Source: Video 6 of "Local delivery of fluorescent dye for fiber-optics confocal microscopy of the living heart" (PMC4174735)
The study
The authors test ways of delivering fluorescent dye for fiber-optics confocal microscopy of isolated, Langendorff-perfused Sprague-Dawley rat hearts, arrested with high-potassium, low-calcium solution. They compare dye in the perfusate (a model of systemic delivery) with dye released locally from a foam-agarose carrier around the probe tip.

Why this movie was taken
It shows the sinoatrial node region with local delivery, using a 1% agarose carrier loaded with fluorescein sodium. Single greyscale panel: bright is fluorescein, taken to mark extracellular space; dark is taken as intracellular space without dye. Focal depth is about 26 µm; the stated field of view is 186 by 130 µm. Acquisition was at 12 Hz; no clock is printed and playback timing is not stated. The blue scale bar is unlabelled (roughly 20 µm if the full field is shown).

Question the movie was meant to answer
What tissue structures can be seen in this region with locally delivered dye, and how are they arranged?

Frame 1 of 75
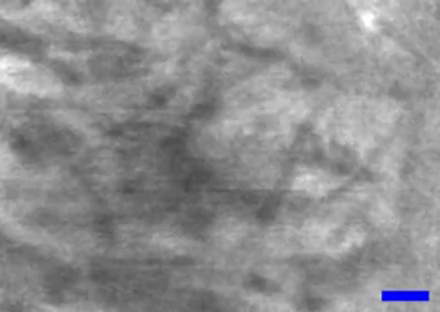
The sinoatrial node is the heart's pacemaker: small, weakly contractile nodal myocytes lie in a dense connective-tissue matrix with fibroblasts, nerves and vessels, and in a beating heart their spontaneous depolarisation spreads through gap junctions into the atrial muscle. Here that activity should be suppressed. High potassium holds the cells depolarised, which inactivates the sodium channels of the atrial muscle. The nodal upstroke depends instead on L-type calcium current [PMC7063087], so sustained depolarisation and low calcium probably act together there; low calcium also limits contraction. The experiment therefore probes architecture rather than rhythm. Fluorescein, a small dye that intact membranes largely exclude, diffuses from the agarose carrier into the interstitium and leaves cell interiors dark.

The dye has already reached about 26 µm below the surface, filling broad, irregular patches of extracellular space. Between them run dark bands roughly 8–12 µm wide that bend, branch and meet at various angles, probably cells or small bundles of cells seen in part. They do not form the regular striated array known from working atrial muscle, which fits the irregular, reticular extracellular space described for nodal tissue [PMC4725960]. Contrast is low and few cell borders are sharp, so nodal myocytes cannot be told from fibroblasts or other unstained structures, and dye alone cannot identify the node. One frame cannot show whether the tissue is still.

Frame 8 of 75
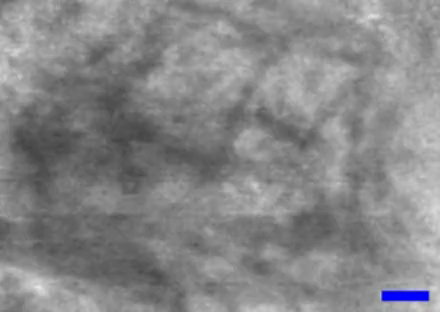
The nodal tissue holds its arrangement through most of this interval, then slides as a unit relative to the probe. The dark bands and the dye-filled spaces between them first shift together by about 5 µm between frames 3 and 4 and creep partly back by frame 6. They then move the opposite way by about 30 µm over the next two frames, under 0.2 s if each frame is one 12 Hz acquisition. That is far too fast for cell migration, and the central structures keep their spacing without obvious shortening, so nodal contraction is unlikely. Movement of the probe or tissue is the likeliest cause, though a brief residual contraction elsewhere cannot be excluded.

The dark bands now look more continuous, enclosing rounded dye-rich compartments about 15–40 µm across. A slight change in focal depth may contribute, and new tissue has entered the field. This strengthens the picture of a branching network in abundant extracellular matrix rather than parallel fibres, but whether the bands are nodal myocytes, fibroblasts or nerves remains unresolved. There is no clear sign of further dye loading.

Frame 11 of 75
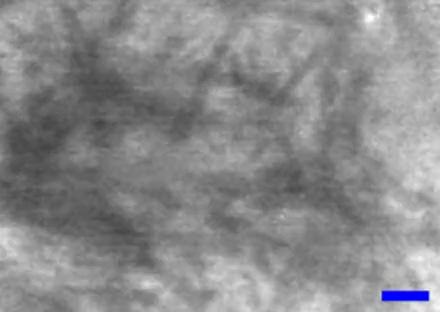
The nodal tissue is still sliding beneath the probe, not actively rearranging. One recognisable junction, where dark bands meet beside a rounded dye-filled compartment, moves about 20 µm in three unequal steps, and its neighbours follow in roughly the same direction. The tissue neither returns nor visibly shortens over this roughly 0.25 s (at 12 Hz), so continuing slippage explains the motion better than a contraction followed by relaxation.

As it slides, the slice probably also changes slightly in depth. The rounded compartment loses its outline, while narrower dark strands, roughly 4–6 µm wide, become clearer and run obliquely into the thicker band, with dye-filled spaces between them. This shows that the network includes fine branches. They could be slender nodal myocytes, which are known to be thin and interwoven, or fibroblast or nerve processes. Capillaries are another possibility: with dye delivered locally, vessels carrying dye-free perfusate could look dark, so dark need not mean intracellular.

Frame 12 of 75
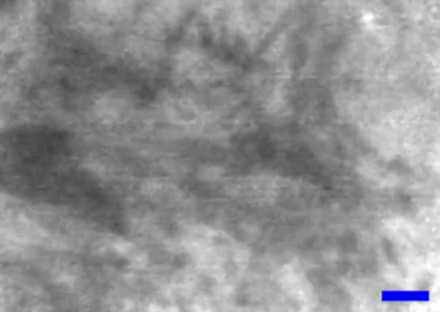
The nodal tissue makes another rapid slide beneath the probe, faster than in the preceding steps. The V-shaped junction of fine dark strands, the thick dark band and the dye-filled spaces between them all move about 18 µm in the same direction in one frame, roughly 0.2 mm/s at 12 Hz. Their spacing changes little, so the network behaves as one mechanically connected sheet, without visible local shortening. Slippage remains likeliest, though a contraction elsewhere could pull on it. One bright spot barely moves, so it probably belongs to the probe or its optics rather than to a dye-filled tissue pocket.

The junction survives this shift, which supports a real branching arrangement. The thick band looks darker and more sharply bounded, probably because of a small depth change and distortion during scanning. A faint dye-rimmed ring about 14 µm across appears near the centre, perhaps a cell or small vessel cut across, but one frame cannot establish that.

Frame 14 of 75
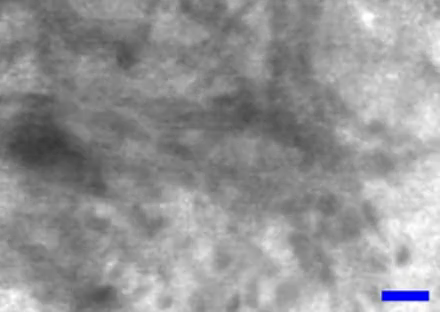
The nodal tissue keeps sliding beneath the probe in the same direction but is slowing: its landmarks travel about 12–13 µm in the first frame step and about 6 µm in the second. The upper dark knot, the tip of the thick dark band and darker patches across the network keep nearly the same spacing, so there is no measurable local shortening. Decelerating slippage fits best, perhaps as the connective-tissue matrix takes up the strain, though a pull from elsewhere remains possible. The bright spot again stays put, supporting its origin in the probe.

The faint ring cannot be followed, so it no longer counts as evidence for a cell or vessel cut across. Newly exposed tissue instead contains several rounded dark profiles, mostly about 5–10 µm across, in dye-rich matrix. One persists across both later frames and moves with the tissue, making it a real structure: perhaps a thin myocyte or process cut obliquely, a fibroblast or a dye-free capillary.

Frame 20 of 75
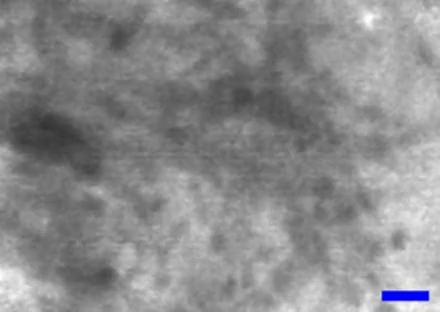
The nodal tissue is settling beneath the probe: its landmarks move about 4 µm over the first two frame steps, then mostly 1 µm or less per step, totalling about 7 µm in the same direction. The upper dark knot and the small dark profile far across the field keep their separation to within about 1%, so the network is still not measurably shortening. An isolated rat heart typically beats several times a second, so roughly 0.5 s (at 12 Hz) should span more than one beat. No to-and-fro motion appears, which supports chemical arrest.

While the tissue is nearly still, its fluorescence fades by about 1% per frame, most simply because the scanning laser bleaches the dye faster than fresh fluorescein arrives, although a depth change may contribute. Brightness over these seconds therefore cannot be read as dye uptake or washout.

With less motion, several rounded dark profiles can be followed throughout, confirming them as tissue structures. They lie scattered in dye-rich matrix beside a greyer zone that probably holds more closely packed, unresolved cells. Cell bodies, processes running through the slice and dye-free capillaries all remain possible. The large dark patch's changing lower edge probably reflects small depth shifts, not altered cell shape.

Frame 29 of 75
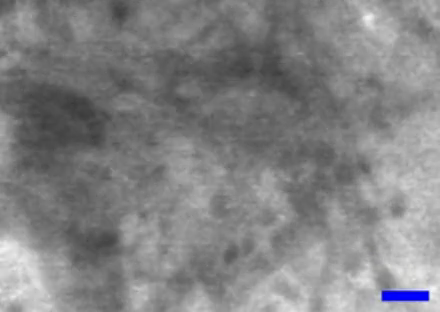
The nodal tissue had only paused, not settled: it creeps about 4 µm beneath the probe up to frame 27, then slides roughly 7–10 µm farther in the same direction by frame 29. It again does not return, and the probe's bright spot stays put. This stop-and-go motion could come from stick-slip at the tissue–agarose contact or from the probe itself being moved; the two would look alike here, and tension from elsewhere could contribute. The lower dark mass and upper knot end about 4% closer along the slide, but line-by-line scanning of moving tissue can produce such compression, so this is weak evidence for contraction.

The network also gains continuity, probably through a small depth change. The large dark patch fades and broadens into grey tissue reaching the lower dark mass, forming a wide band beside dye-rich matrix. Two neighbouring dark profiles, about 5–7 µm across, sharpen while moving with the matrix. They could be slender nodal myocytes in cross-section, fibroblasts or dye-free capillaries; newly exposed tissue adds more branching dark strands.

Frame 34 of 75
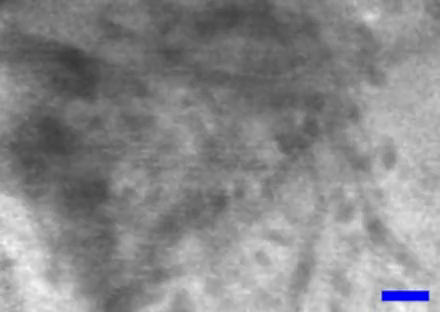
The nodal tissue is now in a sustained slide beneath the probe. Its landmarks travel about 22 µm in the same direction over five frame steps, roughly 6 µm in the first and 4–5 µm in the rest (about 50–70 µm/s at 12 Hz), while the probe's bright spot stays nearly in place. This steadiness is less like stick-slip and suggests continuous probe or tissue drift. Landmarks that can be followed keep their spacing to within a few percent, so contraction still has no clear support.

The slide exposes more of the architecture. The paired dark profiles become part of an oblique dark band that converges with the wide band beyond them, probably through newly exposed tissue and a small depth change. Along its border, dye-rich matrix contains short profiles and two separate strands, about 5–7 µm wide and at least 20 µm long, running at different angles. They could be slender myocytes, fibroblast or nerve processes, or dye-free capillaries; their shape alone does not decide.

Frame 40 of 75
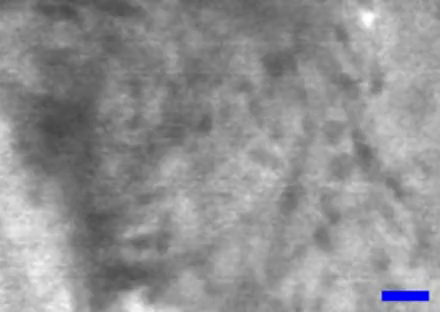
The nodal tissue slows and then jumps again: its steps shrink from about 7 µm to 2–3 µm by frame 39, followed by roughly 10–11 µm into frame 40. The total is about 34 µm in the same direction, without return. Uneven movement of the probe would look the same as slip at the tissue–agarose contact, so the recording leaves the driving force open. Widely separated landmarks travel similar distances, which again argues against local contraction.

The two separate strands now prove longer than I estimated: at best each can be traced for about 60 µm at only 5–7 µm wide, converging toward the dark knot, with scattered small profiles between them. A long slender nodal myocyte, several joined end to end, a nerve or a dye-free capillary would all fit. The wide band tapers along a dye-rich space, with narrow dye-filled clefts between short side branches. The oblique band fades by frame 40, probably through a depth change.

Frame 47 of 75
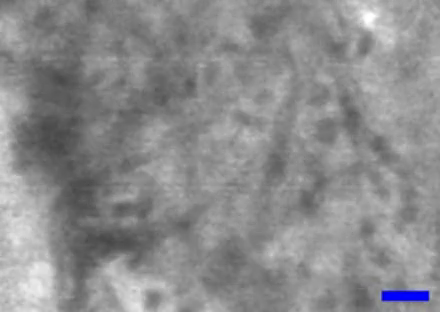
The nodal tissue finishes the jump that began at frame 40 and returns to slow creep. Its landmarks move about 5 µm and then 4 µm in the first two frame steps, then mostly 1–3 µm or less, again without reversing. The upper knot and the lower profile beside the strands end no closer together, so contraction remains unsupported. A contact relaxing after release would slow in this way, but so would a probe coming gradually to rest; the force itself is not visible.

The steadier tissue confirms more of the network. Both slender strands persist, and the inner one is now almost continuous for about 70 µm. Rounded profiles about 8–10 µm across lie between them and move with them, perhaps myocytes or other cells cut across. The wide band's lower side branch now appears to continue into a finer oblique strand, probably through a small depth change. Beyond it, a roughly 7 µm profile surrounded by fluorescein moves with the tissue from about frame 43; it could be a cell, a nerve process or a dye-free capillary.

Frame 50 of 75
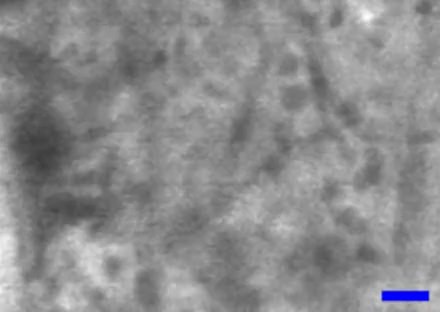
The nodal tissue makes its first large reversal: it jumps about 15–21 µm in one frame, returns in the next, and then slides on, ending roughly 18–22 µm along a different line from that jump. Widely separated landmarks share the excursion and keep their spacing to within a few percent, while the probe's bright spot barely moves. A jolt to the probe or tissue is therefore likely, but a brief residual contraction elsewhere is now harder to exclude; purely one-way slip and creep no longer explains everything.

The outer strand breaks into separate oval profiles at the peak of the jump, then reappears as a strand, probably because the optical slice changed depth. Some rounded profiles may thus be longer structures cut obliquely. Two rounded profiles, about 10–12 µm across, persist between the strands, while the inner strand fades to a shorter segment. New tissue adds another dark band about 10–12 µm wide, at least 50 µm long and differently angled, supporting interwoven architecture without identifying its cells.

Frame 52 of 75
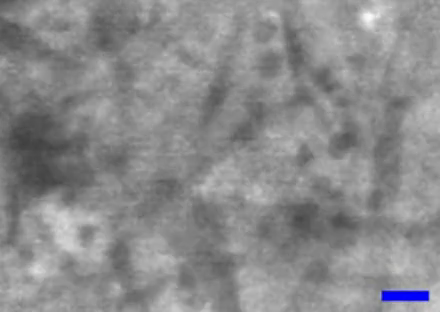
The nodal tissue resumes a one-way slide: its landmarks travel about 6–9 µm, then 10–12 µm, without returning, while the probe's bright spot stays nearly in place. Widely separated profiles keep their spacing to within about 2%, so there is still no sign of local shortening. The jolt before frame 50 therefore looks more like an isolated mechanical disturbance than the start of rhythmic contraction, although 0.17 s (at 12 Hz) is too short to settle that.

The large dark mass loses the dye-filled clefts that separated its side branches and becomes one continuous area, probably because the slice shifted into more tightly packed tissue. Its internal divisions thus depend on depth. In contrast, the newly exposed band across the field sharpens, at about 10–12 µm wide and 45–50 µm long, and the two rounded profiles between the strands persist. This supports them as real structures, perhaps myocyte bundles and obliquely cut cells, though dye-free vessels remain possible.

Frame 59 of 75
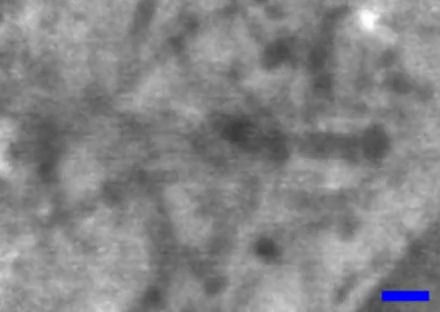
The nodal tissue keeps sliding one way beneath the probe, about 47 µm in all: roughly 13 µm and then 9–10 µm in the first two frame steps, then unevenly at about 3–7 µm per step. It does not reverse, and separated landmarks stay close to their original spacing. That still favours passive movement over contraction, with the earlier jolt an isolated event.

The slide brings in the clearest evidence so far for differently oriented elements. From the dark knot, a band about 11 µm wide and 40 µm long sharpens and ends in a rounded profile, lying nearly perpendicular to the band found earlier. Below it, two dark strands converge around a dye-rich compartment, and a separate profile about 10 µm across moves with them. Myocyte bundles and dye-free vessels both fit.

From about frame 57, a larger dark region enters with a straight border and a thin strand alongside. It could be a thick muscle bundle, a connective-tissue boundary or a dye-free vessel, perhaps even the nodal artery, along which pacemaker cells lie in the rat [PMC2845824].

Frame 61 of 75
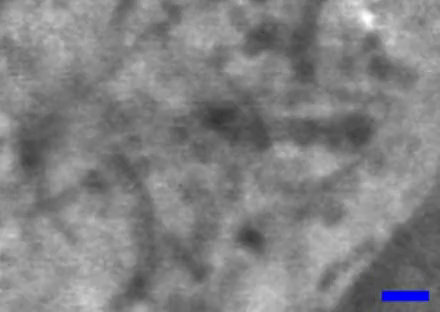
The nodal tissue keeps sliding in the same direction but slows, moving about 5–6 µm in the first frame step and about 3 µm in the second. The dark knot and the isolated rounded profile end no closer together, perhaps 3–4% farther apart, so there is again no evidence of contraction.

The large dark region's border, now visible for about 70 µm, moves with the tissue, which makes it anatomical rather than an edge of the probe's view. A strand about 5 µm wide runs parallel to it across a narrow dye-filled space. The region's fairly uniform interior shows no clear fluorescein-filled clefts; this somewhat favours a dye-free vessel lumen over a muscle bundle, but weak dye penetration could also hide clefts.

Elsewhere, a fine oblique strand links the horizontal band's rounded end to neighbouring grey tissue. A formerly rounded profile becomes the tip of another oblique strand, probably through a small depth change, supporting the idea that some profiles are cut-across elongated structures.

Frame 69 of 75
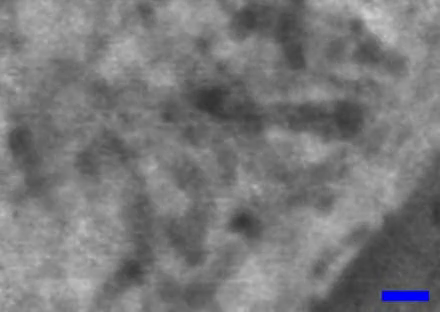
The nodal tissue is nearing rest beneath the probe: its landmarks drift only about 5–7 µm up to frame 66, then move back sideways by 2–4 µm while still creeping along their other axis, ending about 6–8 µm from where they began. Separations among the dark knot, the band's rounded end and the isolated profile change by up to about 3%, but in opposite senses, so they show no coordinated shortening. This small reversal probably reflects elastic recoil or slight probe movement; no repeated beat appears over roughly 0.7 s (at 12 Hz). Fluorescence falls by about 7% in this slow stretch, partly because more of the dark region is in view but probably also through bleaching, so it does not show dye washout.

The large dark region's border is now visible for about 80 µm, but a darker patch lies just inside it at the field's edge. Its interior is thus less uniform than I described, which weakens the case for a vessel lumen; a muscle bundle with poor dye access remains equally plausible. The strand alongside breaks into two segments and the fine oblique strand fades, probably through a small depth change, whereas the horizontal band and isolated profile persist as reliable structures.

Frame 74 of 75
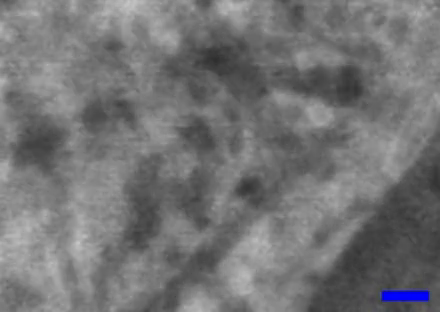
The nodal tissue was not coming to rest after all: its landmarks move about 15–18 µm beneath the probe over five frame steps, slowing to about 2 µm per step midway and then returning to about 4 µm. The dark knot and isolated profile end about 7% farther apart while other pairs close by 2–3%, which suggests mixed distortion from depth change and scanning, not coordinated contraction.

The slide resolves another dark band, about 8–10 µm wide and at least 55 µm long, running nearly parallel to the large region's border but oblique to the horizontal band. Alignment may therefore be local within an interwoven network. Most of the slide runs along that straight border, so the border itself advances only about 6 µm, close to the roughly 8 µm expected if it is fixed in the tissue. The darker patch inside the region also travels in the same direction as its surroundings, so the region is probably solid tissue, or a vessel with its wall, rather than an optical shadow. The elongated profile at the opposite side broadens into a patch about 20 µm across, another structure whose outline depends on depth. Fluorescein still reveals architecture without identifying the cells.

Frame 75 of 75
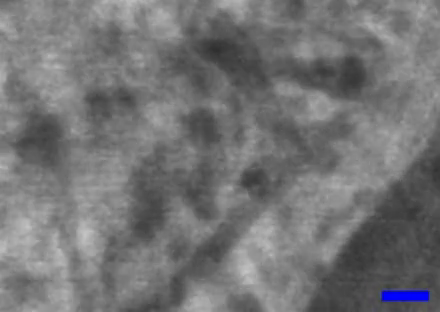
The nodal tissue ends the movie still creeping beneath the probe: most landmarks move another 3–5 µm in one frame step, and the dark knot and isolated profile keep their separation to within about 1%. Passive movement with the heart arrested remains the best reading. This motion runs almost parallel to the large dark region's border, which barely shifts, as a straight edge sliding along itself would.

The oblique dark band beside that border becomes more continuous, about 9 µm wide and traceable for roughly 60 µm, supporting local alignment with the large region. The horizontal band still lies across it, so the final view retains differently oriented elements in fluorescein-filled matrix. That fits interwoven nodal tissue, but fluorescein alone cannot separate myocyte bundles, fibroblasts, nerves and dye-free vessels, or prove that this is the node.

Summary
The sinoatrial node normally paces the heart through small myocytes held in dense connective tissue. Here high potassium and low calcium suppress its activity, so the movie probes architecture. Fluorescein from the agarose carrier has already filled the interstitium at about 26 µm depth and shows no clear further loading. Whenever the tissue pauses, its signal fades by about 1% per frame, probably through bleaching, so brightness does not report dye uptake or loss here.

Over about 6.2 s (if each frame is one 12 Hz acquisition), the tissue mostly slid beneath the probe in jumps and creeps, notably at 0.4–1.1 s, 2.2–3.3 s and 4.0–4.9 s. A small reversal came at about 0.2 s, and a jolt and return at about 3.8–4.0 s. Landmarks mostly kept their spacing, and no repeated beat or coordinated shortening appeared. Net travel was about 280 µm, more than the field is wide, and other recordings from the study show similar stop-and-go travel. Movement of the probe across arrested tissue is therefore likelier than contraction; slip at the contact may add to it.

The slide carried the view from branching bands and rounded profiles (to about 1.1 s), past slender strands and a wide tapering band (about 3.3 s), to crossing bands and a large, straight-bordered dark region (4.7–6.2 s). Small depth changes probably altered many outlines.

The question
The movie answers this partly. Locally delivered fluorescein outlines bands about 8–12 µm wide, strands about 5–7 µm wide, rounded profiles mostly 5–12 µm across, and broad dye-filled spaces. They form an irregular, branching arrangement rather than one parallel array. Frame 14 shows scattered profiles, frame 40 converging strands, and frames 59 and 75 differently oriented bands; frame 75 also shows local alignment beside the large dark region. This fits nodal tissue: in related work with the same kind of dye carrier, blinded examiners separated irregular, reticular nodal images from striated atrial muscle with 98–99% sensitivity and specificity [PMC4725960]. Cell identity remains unresolved: myocytes, fibroblasts, nerves and dye-free vessels can all look dark, an optical section in that work was about 7 µm thick, and one drifting slice cannot give three-dimensional arrangement or prove that this is the node.

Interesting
1. The large dark region has a straight border about 80 µm long and a parallel band nearby (frames 59–75). Its border and a darker patch inside it travel with the tissue, so it is probably anatomical. It could be a muscle bundle, perhaps at a nodal boundary, or a vessel, even the nodal artery, along which rat pacemaker cells lie [PMC2845824]. The border is fairly certain, its identity very uncertain. A differently coloured intravascular dye, then HCN4 and connexin-43 staining of the same site, would test this.

2. Two slender strands, traceable for 60–70 µm, converge among rounded profiles (frames 40–47). They may be nodal myocytes joined end to end, nerves or capillaries. Their continuity is moderately certain. Depth stacks with HCN4, neuronal and endothelial markers could separate these.

3. Some rounded profiles become strands and one strand breaks into ovals (frames 48–50, 61), suggesting elongated structures weaving through the slice. I am moderately confident, but depth was not measured during the motion. Stabilised three-dimensional imaging could trace them; it would also show whether the jolt was mechanical, if combined with electrical recording and a contraction blocker.

